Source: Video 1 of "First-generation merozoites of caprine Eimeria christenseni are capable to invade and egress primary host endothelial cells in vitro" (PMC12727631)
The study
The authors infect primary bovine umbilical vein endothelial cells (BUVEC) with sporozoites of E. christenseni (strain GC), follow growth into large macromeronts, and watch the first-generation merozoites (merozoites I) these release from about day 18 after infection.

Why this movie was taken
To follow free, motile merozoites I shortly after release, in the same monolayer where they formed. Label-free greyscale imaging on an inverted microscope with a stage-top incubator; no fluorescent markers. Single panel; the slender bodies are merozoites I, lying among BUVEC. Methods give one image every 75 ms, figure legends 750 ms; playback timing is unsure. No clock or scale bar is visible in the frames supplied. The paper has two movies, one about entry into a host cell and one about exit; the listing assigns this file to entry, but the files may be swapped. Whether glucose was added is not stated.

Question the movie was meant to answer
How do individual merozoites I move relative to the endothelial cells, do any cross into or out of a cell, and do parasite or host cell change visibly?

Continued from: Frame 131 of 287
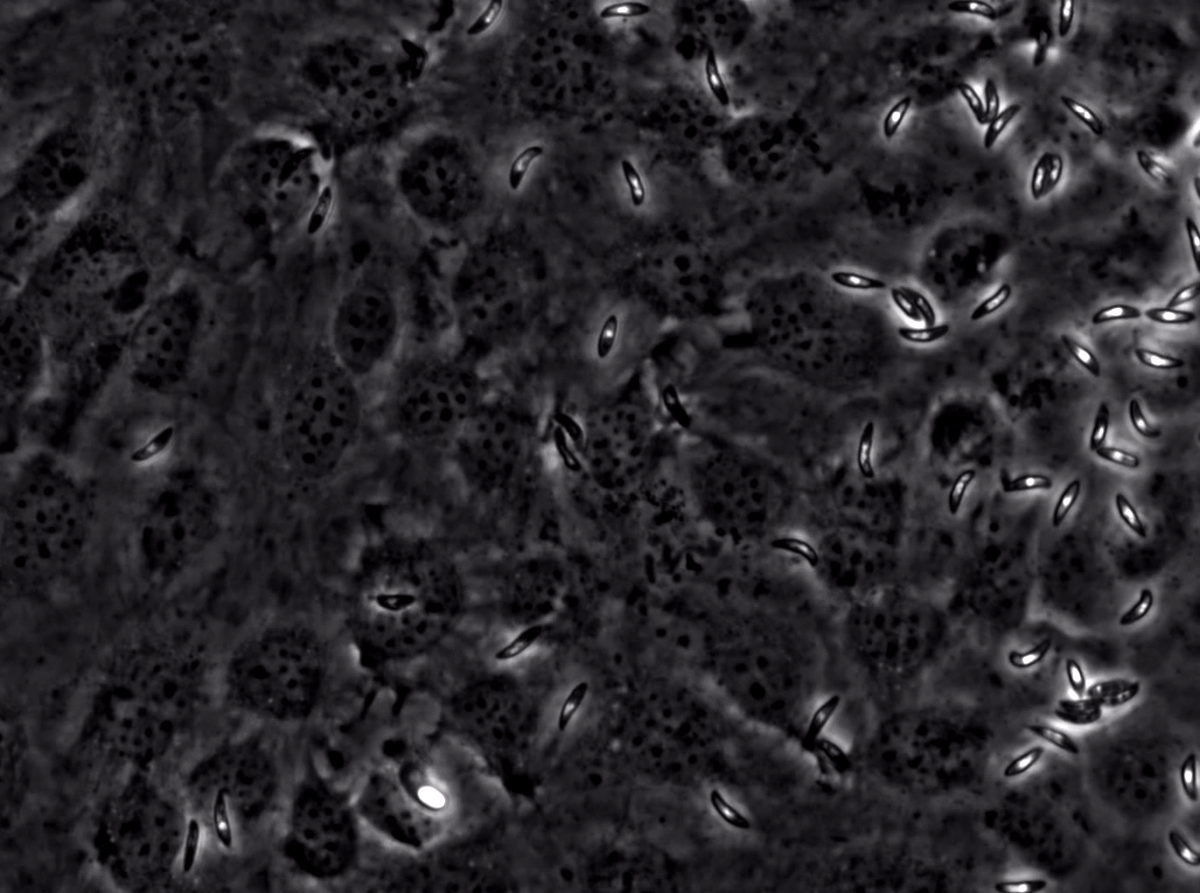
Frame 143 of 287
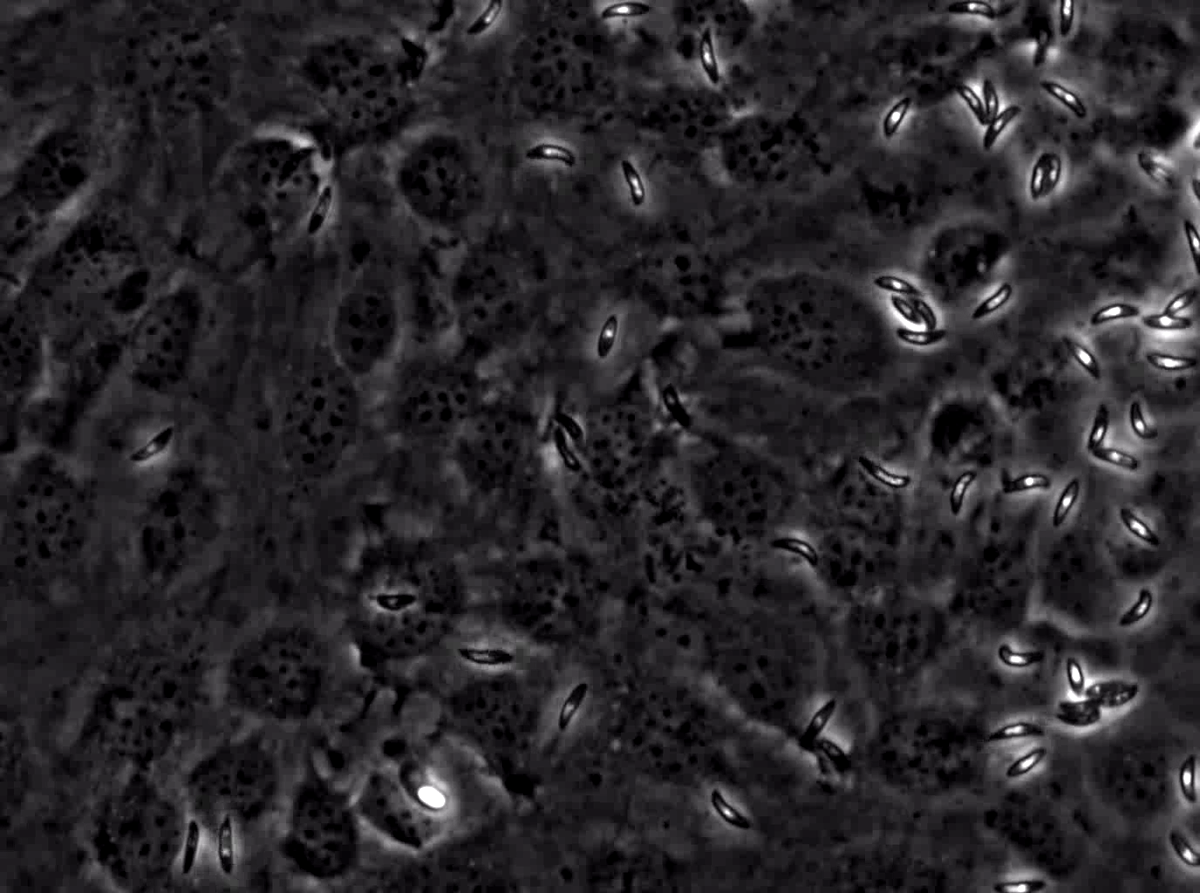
Merozoites are still gliding in short bouts, and contact with a host nucleus or another parasite does not lead to entry here. A merozoite whose tip met the edge of an endothelial nucleus flexes, advances about half a body length and swings steadily from upright to oblique, ending along the upper nuclear margin. Its outline stays complete, with no constriction, so it was probably gliding over the raised nuclear region, which may have deflected it, rather than penetrating.

Another slides nearly a body length from the end of a small cluster to lie alongside it, while its neighbours barely move. Elsewhere, a curved parasite turns from steep to crosswise, mostly early in the interval, and others combine shifts of half a body length or more with turns in different directions. This again fits independent motors and uneven, short-lived grip.

The merozoite over the other nucleus has not moved. The endothelial cells show no retraction or lysis, and no crossing is demonstrated.

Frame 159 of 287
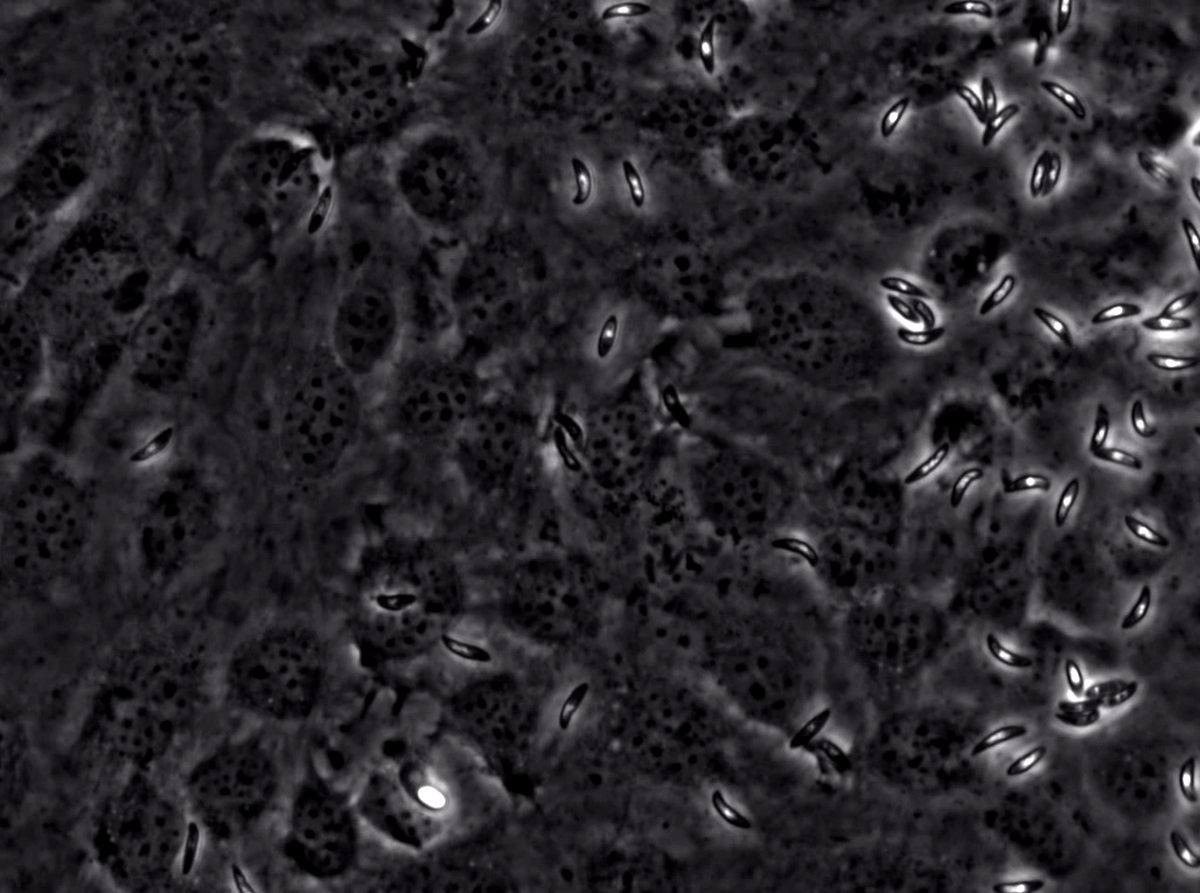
Several merozoites now turn while gliding forward, which suits a curved body being pulled along an arc rather than pivoting in place. The one along the nuclear margin slides off by nearly a body length, its leading tip swinging steadily through about 70° until it meets the edge of the dark rounded host structure. This is the same parasite that crossed that structure earlier: it has curved round and come back, so contact there did not commit it to entering. Because it keeps turning after leaving the nucleus, body curvature and uneven grip could steer it without any deflection. Another bends its path the opposite way, from crosswise to upright, beside a still neighbour.

In the crowded area, a sharply hooked merozoite holds its shape, then opens quickly into a shallow arc, probably as one end loses its grip. Elsewhere, one of a parallel pair slides away while its partner barely moves.

Tip contact with the rounded structure could be probing, but the outline is complete, with no constriction. The merozoite over the nucleus remains still, the monolayer looks unchanged, and no crossing is shown.

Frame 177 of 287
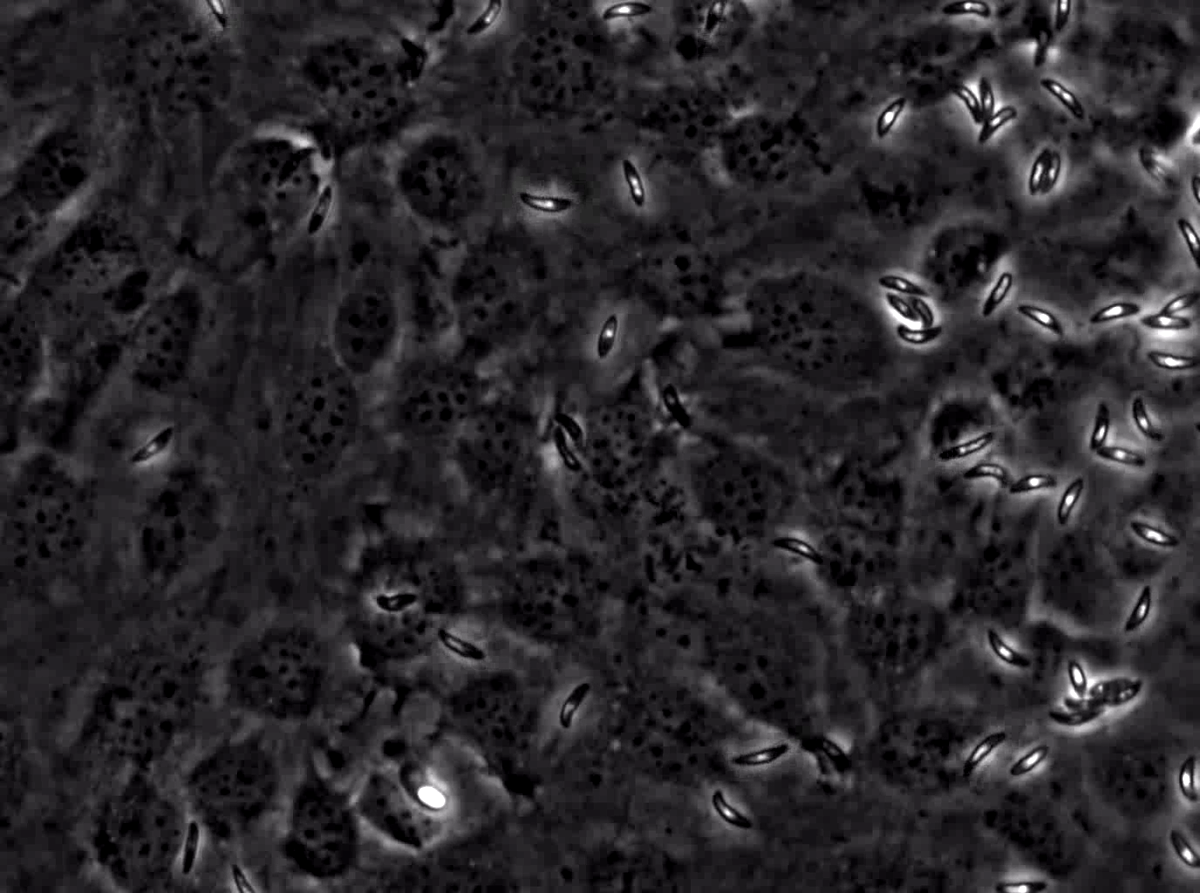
Several merozoites now glide onto or off thick parts of the endothelial cells, and their contrast changes with what lies beneath. The one that returned to the dark rounded host structure slides across its lower edge by about three-quarters of a body length, fastest early. Its outline stays whole without constriction, so passage over the structure remains likelier than entry.

The merozoite that came from another nuclear margin glides nearly three-quarters of a length onto a speckled nucleus, and its bright centre dims by about half. In the reverse direction, a dark merozoite pulls away from its stationary dark partner, swings from steep to nearly crosswise and brightens after about one body length. These could be crossings, but the optical background or focal height probably explains much of the contrast change. On the open monolayer, a curved parasite turns through almost a right angle, then slides along its new axis, so steering precedes the run.

The dark merozoite over the other nucleus has not left, but late in the interval its outline starts to change: a shallow notch forms on one side near one end, and the host region in the notch brightens slightly. It may be flexing against something that holds it. Host cells show no visible damage.

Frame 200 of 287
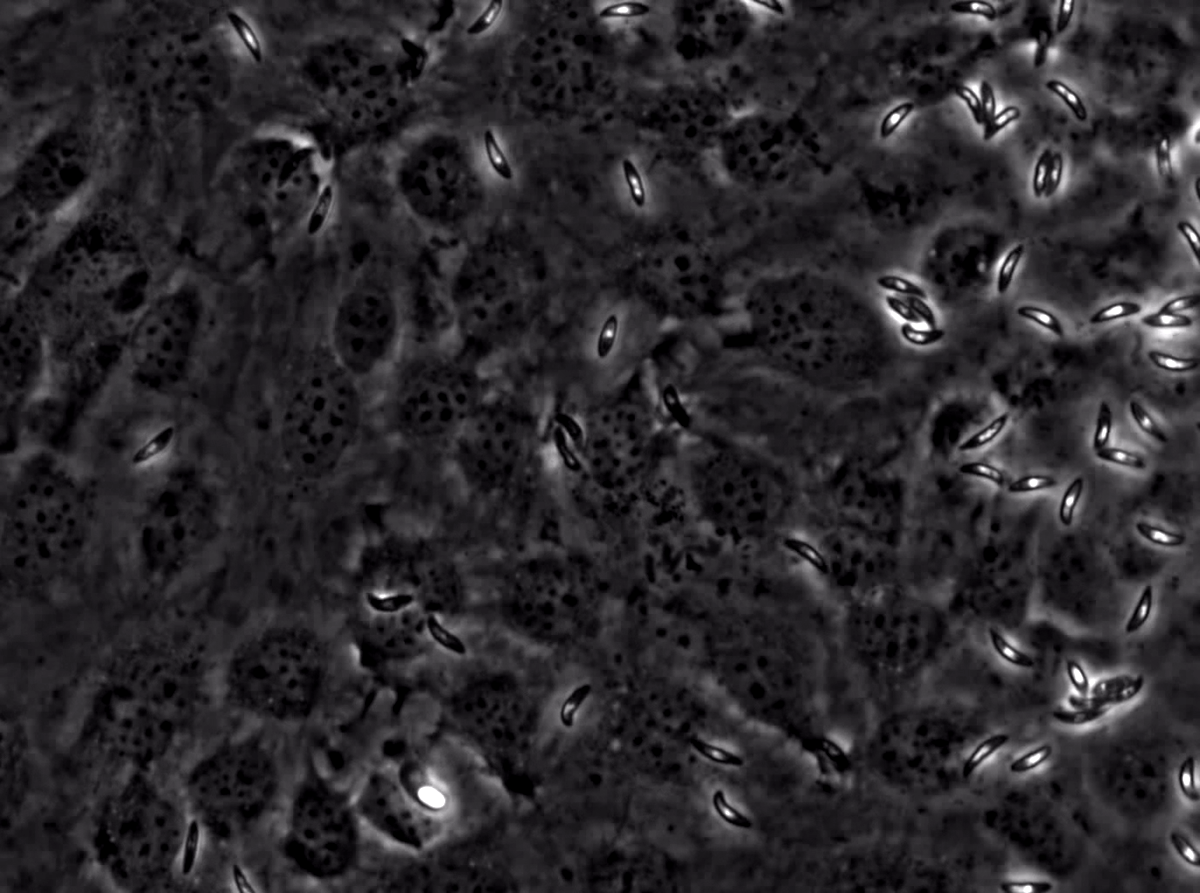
The dark merozoite that has lain over a speckled nucleus since the start now becomes active. The notch near one end deepens into a sharp kink, with a bright spot of host cell in the bend, and is held for several frames. Then, between frames 194 and 195, the kinked end springs outward and the body opens into a longer crescent, while a wide bright patch spreads along its concave side. Sudden release after a held bend suggests that this end had been confined or attached, perhaps under the host surface, and broke free. This is probably the start of emergence, though a tilt or a grip giving way on the surface could look similar.

Elsewhere, turning and forward travel occur together. On open monolayer, one merozoite advances just over a body length while rotating from crosswise to steep, and its upright neighbour stays put. The one that left the dark pair swings about 40° the same way and slides nearly another body length; others turn in the opposite sense, so body curvature and grip probably set each path. The merozoite at the dark rounded structure slides partly off by under half a body length, leaving it distinct, as expected from gliding across it. The host cell around the kinked parasite shows no lysis or retraction.

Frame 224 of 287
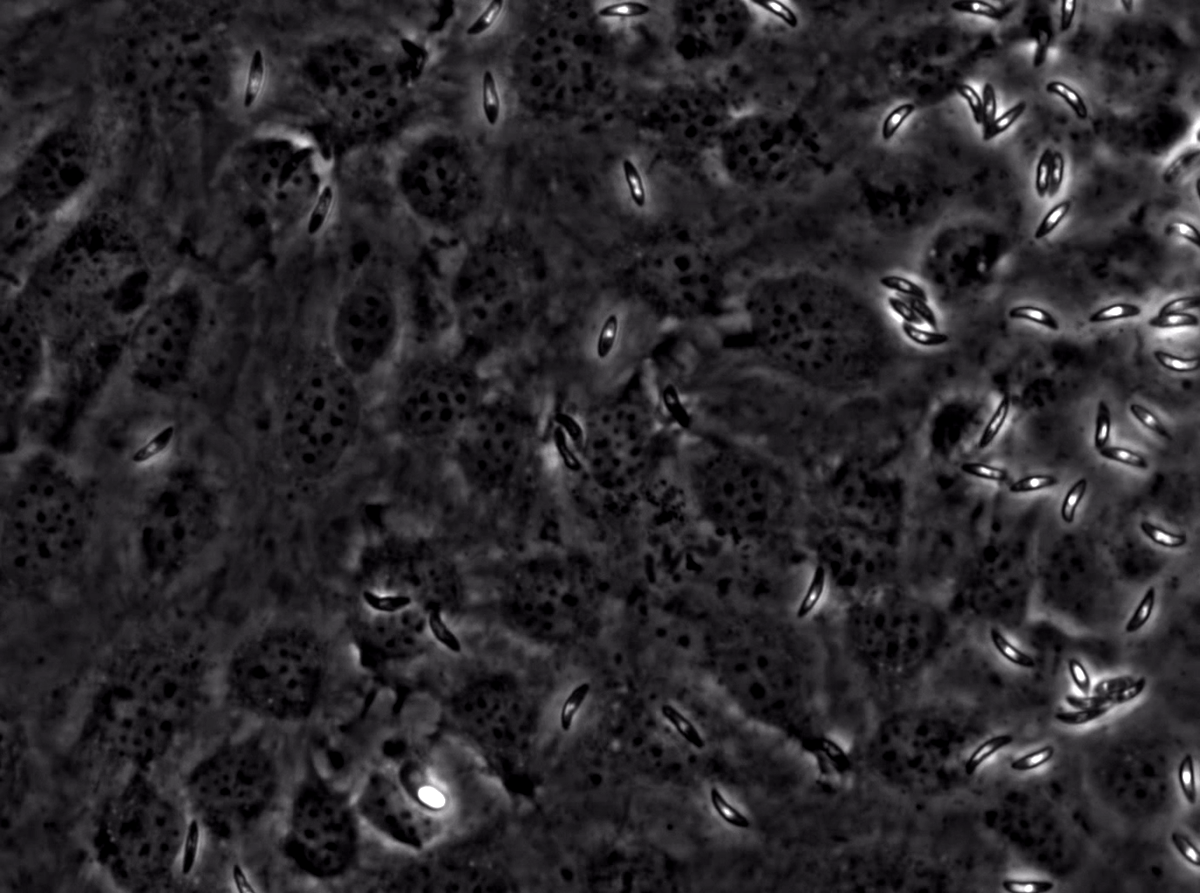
Gliding now combines forward travel with arcing in several merozoites at once. One leaves an endothelial nuclear margin and advances just over a body length toward a stationary pair, slowing near it. Another creeps at first, then speeds up and straightens, also gaining about a body length. On open monolayer, a third swings steadily through upright by more than 60° while moving about three-quarters of a length.

These three and two other gliders turn the same way despite different headings, whereas the parasite beside the dark rounded host structure makes a late, quick swing in the opposite sense. Curved, polarised bodies could bias turning; *Toxoplasma* circles one way in circular gliding but arcs the other way in helical gliding (PMC3906025). This sample is small and fixed handedness is not shown.

The crescent over the speckled nucleus, which sprang open earlier, only creeps along its axis, its freed end leading. The bright patch in the host cell beside it persists, so the change there is lasting rather than a flicker, and its rear still lies over the nucleus. The merozoite from the dark pair moves onto a different speckled nucleus and loses its halo, which could be entry or a darker background. Neighbouring endothelial cells show no obvious damage.

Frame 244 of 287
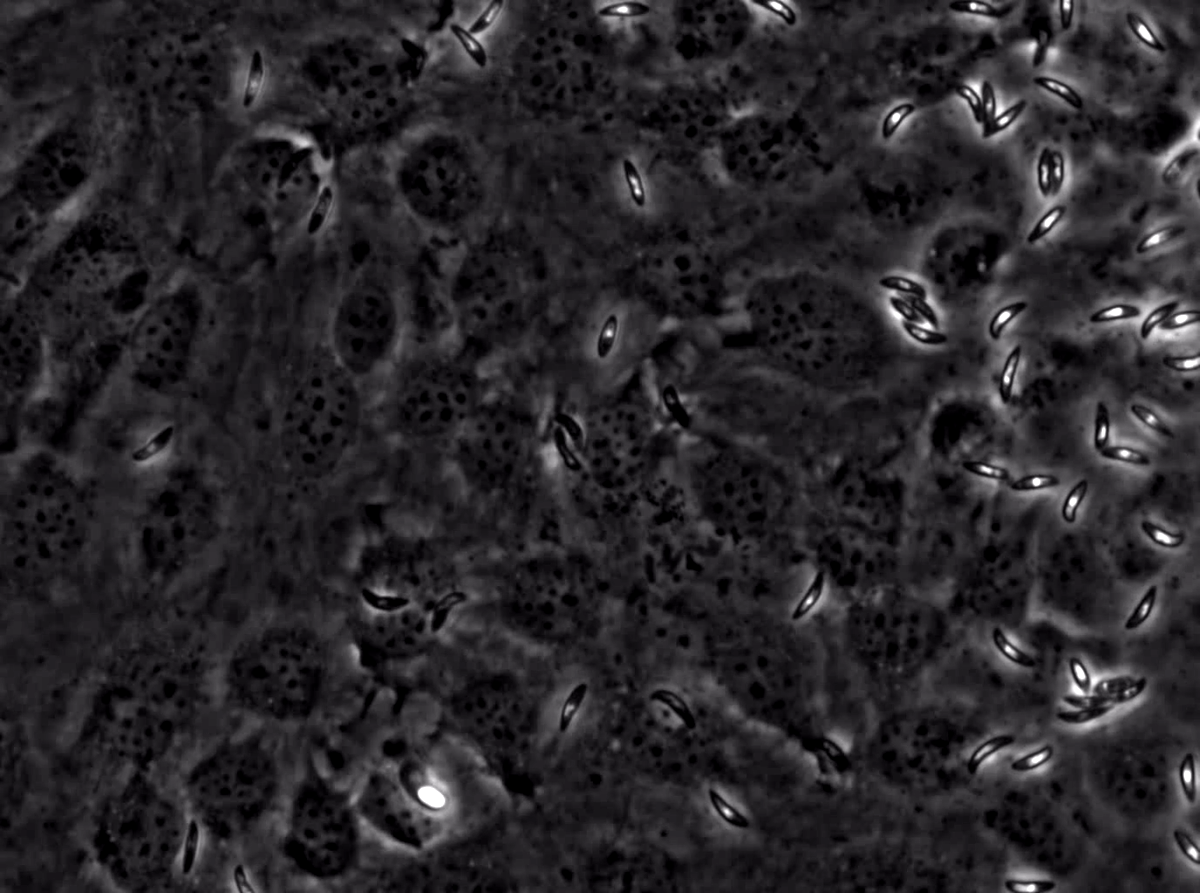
Merozoites keep gliding along arcs, and the one beside the dark rounded host structure now leaves it. It moves off by about a body length, fastest early, while turning upright. Its outline stays complete and the structure persists, again supporting gliding past the structure over exit from it. Just beyond, another merozoite turns from crosswise to steep by about 60° while shifting roughly half a body length. A third, on open monolayer, glides about a body length and swings the same way until it lies close to another parasite.

The merozoite near the crescent's nucleus turns the opposite way. Its front end reaches a dark spot at the nuclear margin, bends sharply and comes out at nearly a right angle, the front half clear-centred while the rear half is still dark. It could be threading through a tight place in the host cell, but overlap with the dark spot could also produce the step in contrast.

The crescent itself hardly moves, still bordered by its bright host patch, and so seems to be held by its rear part. The merozoite that came from the dark pair, on a different nucleus, advances about a third of a length and curves more strongly, with a bright patch on its concave side. No host cell visibly retracts or lyses.

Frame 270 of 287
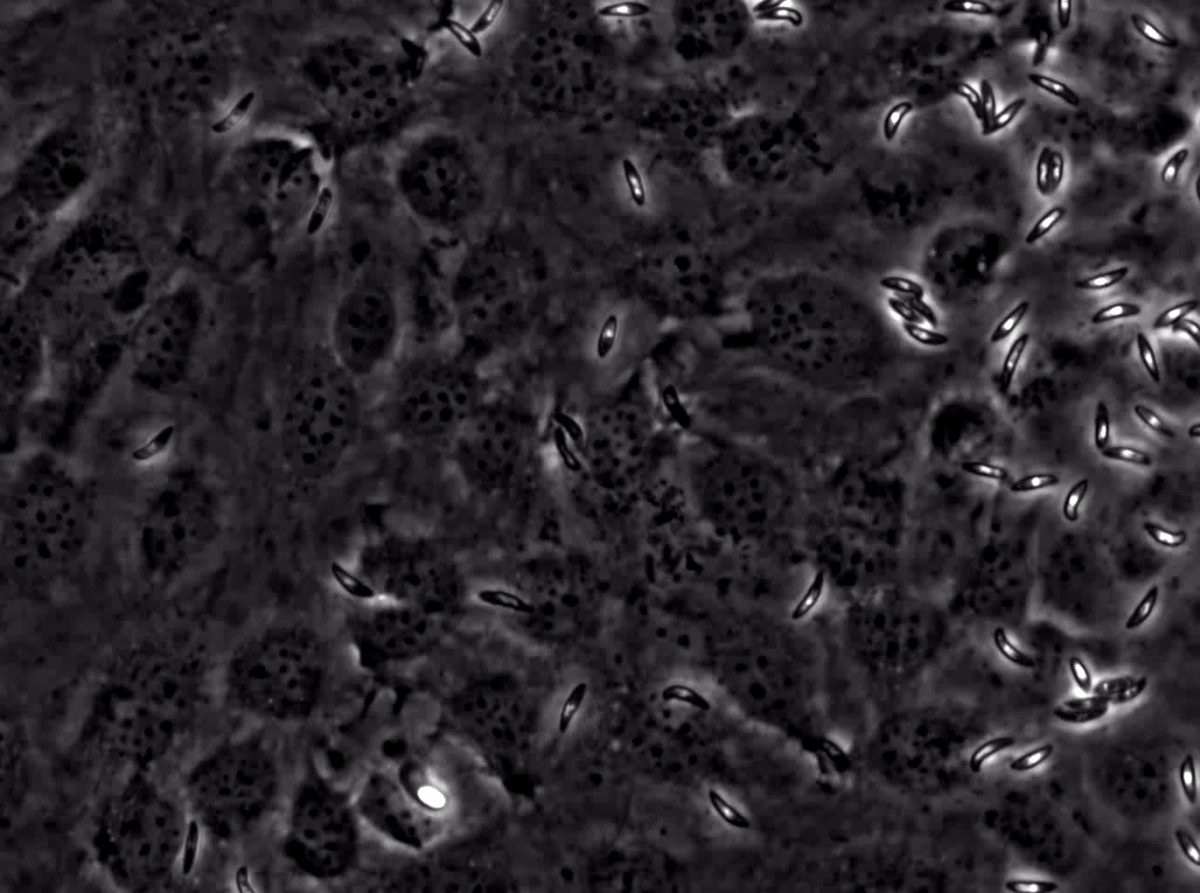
The crescent now leaves the place over the speckled nucleus where it had lain since the start, probably completing its exit from the endothelial cell. From about frame 256 it glides with its freed end leading, moving well over half a body length by frame 270. It straightens and looks longer, having measured only about three-quarters of this length while still. As its rear tip clears the site, around frames 267 to 269, a bright, elongated patch is uncovered in the host cell where the parasite had been. Such a mark fits a dent, track or opening left in the cell; gliding along a surface groove is less likely but not excluded, and no ring-like constriction travels along the body.

Elsewhere, a curved parasite in the crowded area rotates through about half a turn almost on the spot while its upright neighbour hardly moves, so its ends swap. Another leaves its cluster and turns upright early, gliding almost a body length before settling. A third advances just over a body length, first steepening and then turning back, so turning sense can change within one run.

The hooked merozoite beside the crescent's nucleus straightens quickly, gains a halo and glides about a body length toward the neighbouring nucleus. The one from the dark pair swings toward crosswise over its nucleus. No host cell retracts or lyses.

